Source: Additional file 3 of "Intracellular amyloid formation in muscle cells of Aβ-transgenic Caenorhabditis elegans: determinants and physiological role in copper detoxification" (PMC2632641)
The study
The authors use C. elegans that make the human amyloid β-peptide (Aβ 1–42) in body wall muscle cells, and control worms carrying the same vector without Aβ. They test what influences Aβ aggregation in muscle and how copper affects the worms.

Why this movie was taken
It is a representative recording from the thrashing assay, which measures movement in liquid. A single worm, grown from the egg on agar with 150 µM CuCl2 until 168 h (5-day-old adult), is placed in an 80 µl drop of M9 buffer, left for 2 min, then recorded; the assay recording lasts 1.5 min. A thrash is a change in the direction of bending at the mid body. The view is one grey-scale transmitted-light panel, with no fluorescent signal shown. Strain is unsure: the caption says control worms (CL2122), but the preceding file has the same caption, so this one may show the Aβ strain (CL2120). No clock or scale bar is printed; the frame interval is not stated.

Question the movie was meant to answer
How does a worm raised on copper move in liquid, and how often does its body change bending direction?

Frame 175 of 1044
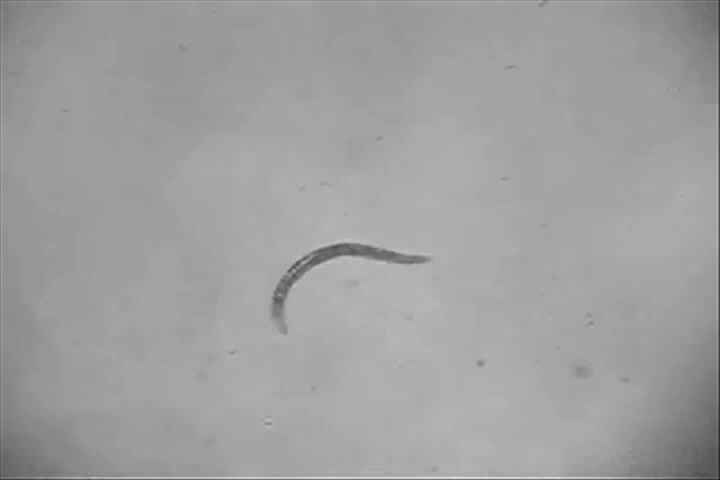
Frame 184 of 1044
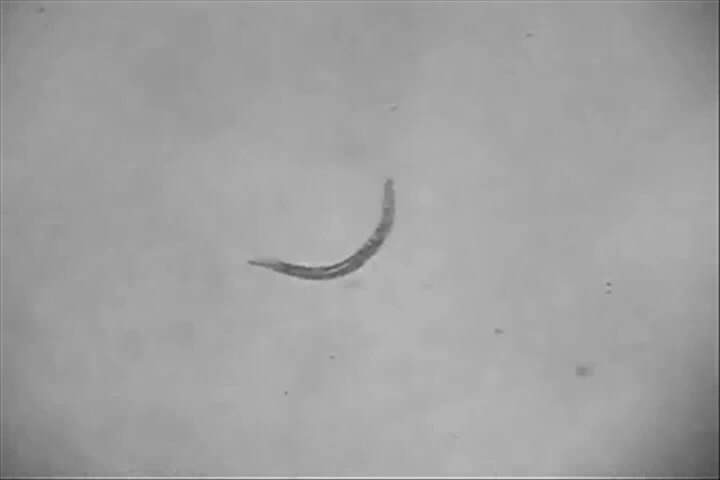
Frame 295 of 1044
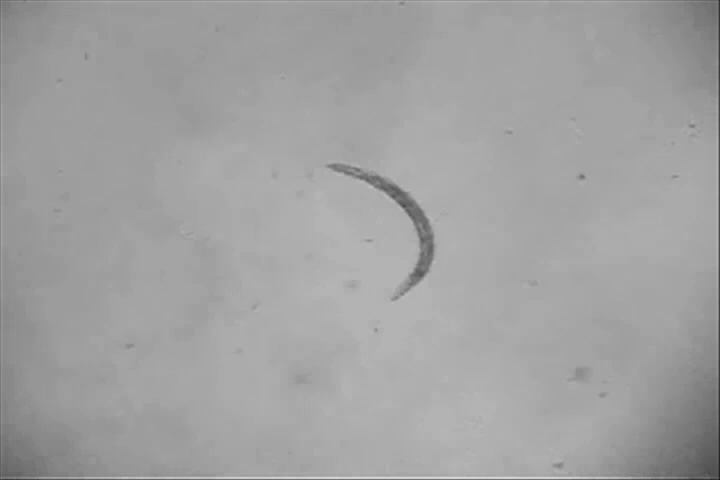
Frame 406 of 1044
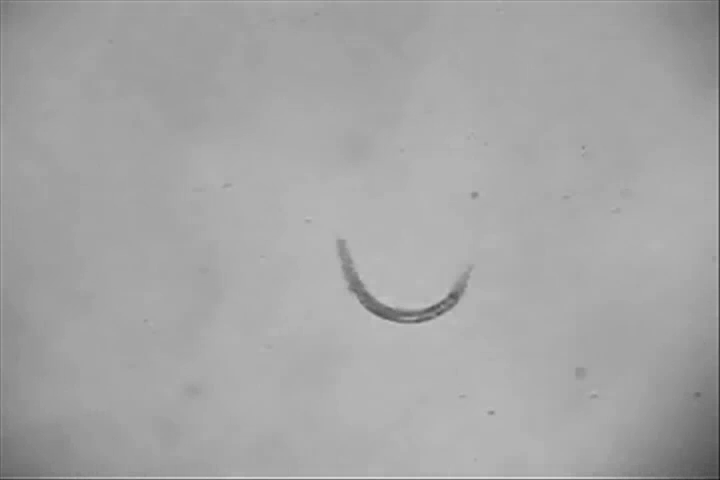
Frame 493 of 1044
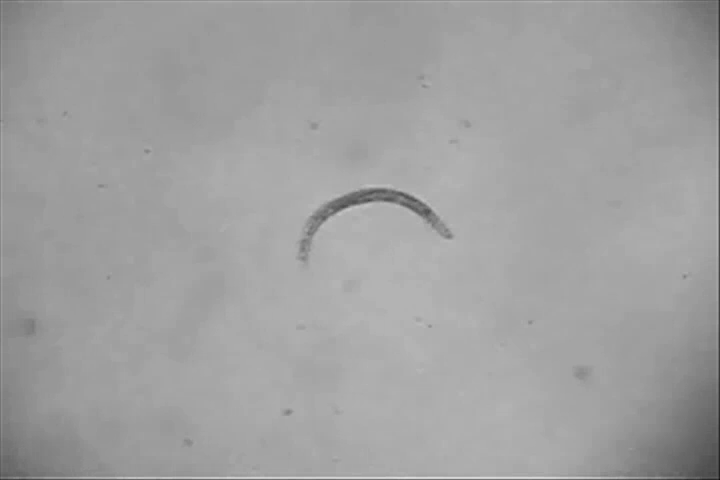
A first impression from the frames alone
A dropped beat: the head starts a new stroke that the body does not follow. Seen: the mid-body stays bent to one side for about 20 frames. The head begins to unbend at 353–355, re-curls to the same side and tightens the body into a near-circle at 359–361, and only then does the reversal pass. A normal half-stroke is about 7 frames, so the hold is close to three half-strokes. Inference: the head rhythm may have kept its normal timing while one wave failed to propagate into the body, like a conduction block with phase preserved. The simpler alternative is that the whole circuit paused and restarted at a new phase. If the first reading holds, a low thrash count scored at mid-body can hide a normal head rhythm. It is a single event, so confidence is low to moderate.

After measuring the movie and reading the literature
Swimming worm fails one stroke, bends same way
A swimming worm once began to bend back the other way with the front half of its body, gave up before straightening and curled more tightly to the same side, so the usual count of body bends missed a beat; whether its rhythm kept time underneath could not be decided.

What could not be settled comes first: whether the worm's rhythm kept time. It was tested in one event and is undecided; the preferred explanation is about even odds.

A worm swimming in liquid throws its body from side to side about every seven frames of this film. Between frames 344 and 365 it did not. The mid-body stayed bent one way for 20.3 frames, 2.8 times the median of 97 strokes. Midway the front unbent at 353-355, re-curled to the same side, and drew the body into a near circle at 359-361 before the reversal passed. Normal-length strokes show dips of at most 0.4 rad per body length; this one is about 3. The event is real.

The reading needs correction. The first reader suggested a head beating normally with a body that failed to follow. Measured along the worm, the unbending is nearly constant over the front 45%, weak at mid-body, and absent near the tail. So it fades. But it was weak from the start, 29-44% of a normal swing, and never straightened the head. A scorer watching the head would have missed the same beat. Two related events, one later in this movie and one in the other worm, do not fade to nothing at the tail.

The stroke after the hold came 1.2 frames before the predicted beat at mid-body and 2.0 at the head; random timing would do as well in about one case in six to one in four. If the file's brief freezes are inserted time, agreement is worse. A rhythm carried forward from before puts a trough where the dip is and leaves a one-sided hump; carried backward from afterwards, it fails.

I prefer a one-sided bend, of the sort this worm uses to coil, added to an ongoing wave and cancelling one half-stroke. Coils in crawling worms have been described as such a sum (PMC5030097). A pause or reset of the oscillator is the main rival. Heading barely changed, so it was no completed turn.

The freeze at 351 precedes the dip, which lies in distinct frames, but may add about two frames to the hold.

Same-side double strokes were found in 2 of 12 long strokes here and 1 of 8 in the companion worm. Both were raised on copper and the strain is uncertain, so nothing can be said about copper or amyloid. The source paper plots only mean thrash counts. This is a modest example of a known kind of behaviour.

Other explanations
(a) Pause with restart, or a threshold oscillator reset that switched back to the same side early: about 0.3. For: phase agreement is no better than 17-48% chance depending on the time base, and the backward fit fails. Against: the front keeps moving at beat-like intervals, so it is not a still pause.
(b) Conduction block with a normal head rhythm (first reader): about 0.1. For: the dip fades from about 3 in front to 0 near the tail. Against: it reaches mid-body, the head stroke is only 29-44% of normal and never crosses zero, and 0 of 2 further events fade to nothing.
(c) Head-cast nested in a body bend (PMC7014571): about 0.05. For: bends ending before mid-body are described. Against: head-casts there do not lengthen the body cycle; here the stroke is 2.8 times longer.
(d) Playback or tracking artefact: below 0.03 for the dip. Frames 353-361 are distinct and the re-curl is visible; about 2 frames of the duration could be a freeze.
(e) Rolling out of plane: below 0.05. Traced length stays 190-206 px.

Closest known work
Nearest: PMC5030097 (opened, passages): coils and omega turns are body-wave phase plus a curvature pulse. Same: one-sided excess bend over a rhythm. Differs: crawling, full turns. What is left as new: one shallow event in a swimmer in which a half-stroke is lost from the mid-body count.
PMC7014571 (opened, passages): bends that end before mid-body (head-casts). Same: front bend fading. Differs: crawling, faster, body cycle not lengthened.
PMC5780042 (opened, passages): head and tail rhythms uncouple under inhibition of neck muscle or neurons or an uneven medium. Differs: imposed, sustained, tail faster than head.
PMC8560089 (opened, passages): phase response and threshold oscillator; the basis of the reset rival; perturbation imposed.
PMC4102393 (opened, passages): CeleST swim measures of attenuation, asymmetry, curling and within-trial variation; single failed strokes are not in the passages read.
PMC2729753 (opened, one passage): thrash scoring at mid-body.
Srivastava et al. 2009, on turning in swimming worms, is cited by PMC5030097 but was not found in the open search and not read; it may already cover this.

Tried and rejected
Freeze frames as the cause of the dip: rejected; as a small addition to its length: not excluded. Head-only stroke: rejected. Normal head rhythm hidden by mid-body scoring: rejected for this event. Double hump in every long stroke: rejected; 108-122 and 127-139 hold without a front dip, 615-630 and 648-666 dip only at the tip. Head by tip width: inconclusive (5.74 against 5.59 px), so the head is assigned by wave direction, which assumes forward swimming; after the coils near 697-793 the tracked ends may be swapped. Phase preservation: not decidable. Not run: carry-forward fit on ordinary stretches, phase test of the two other events, the undecoded frames.

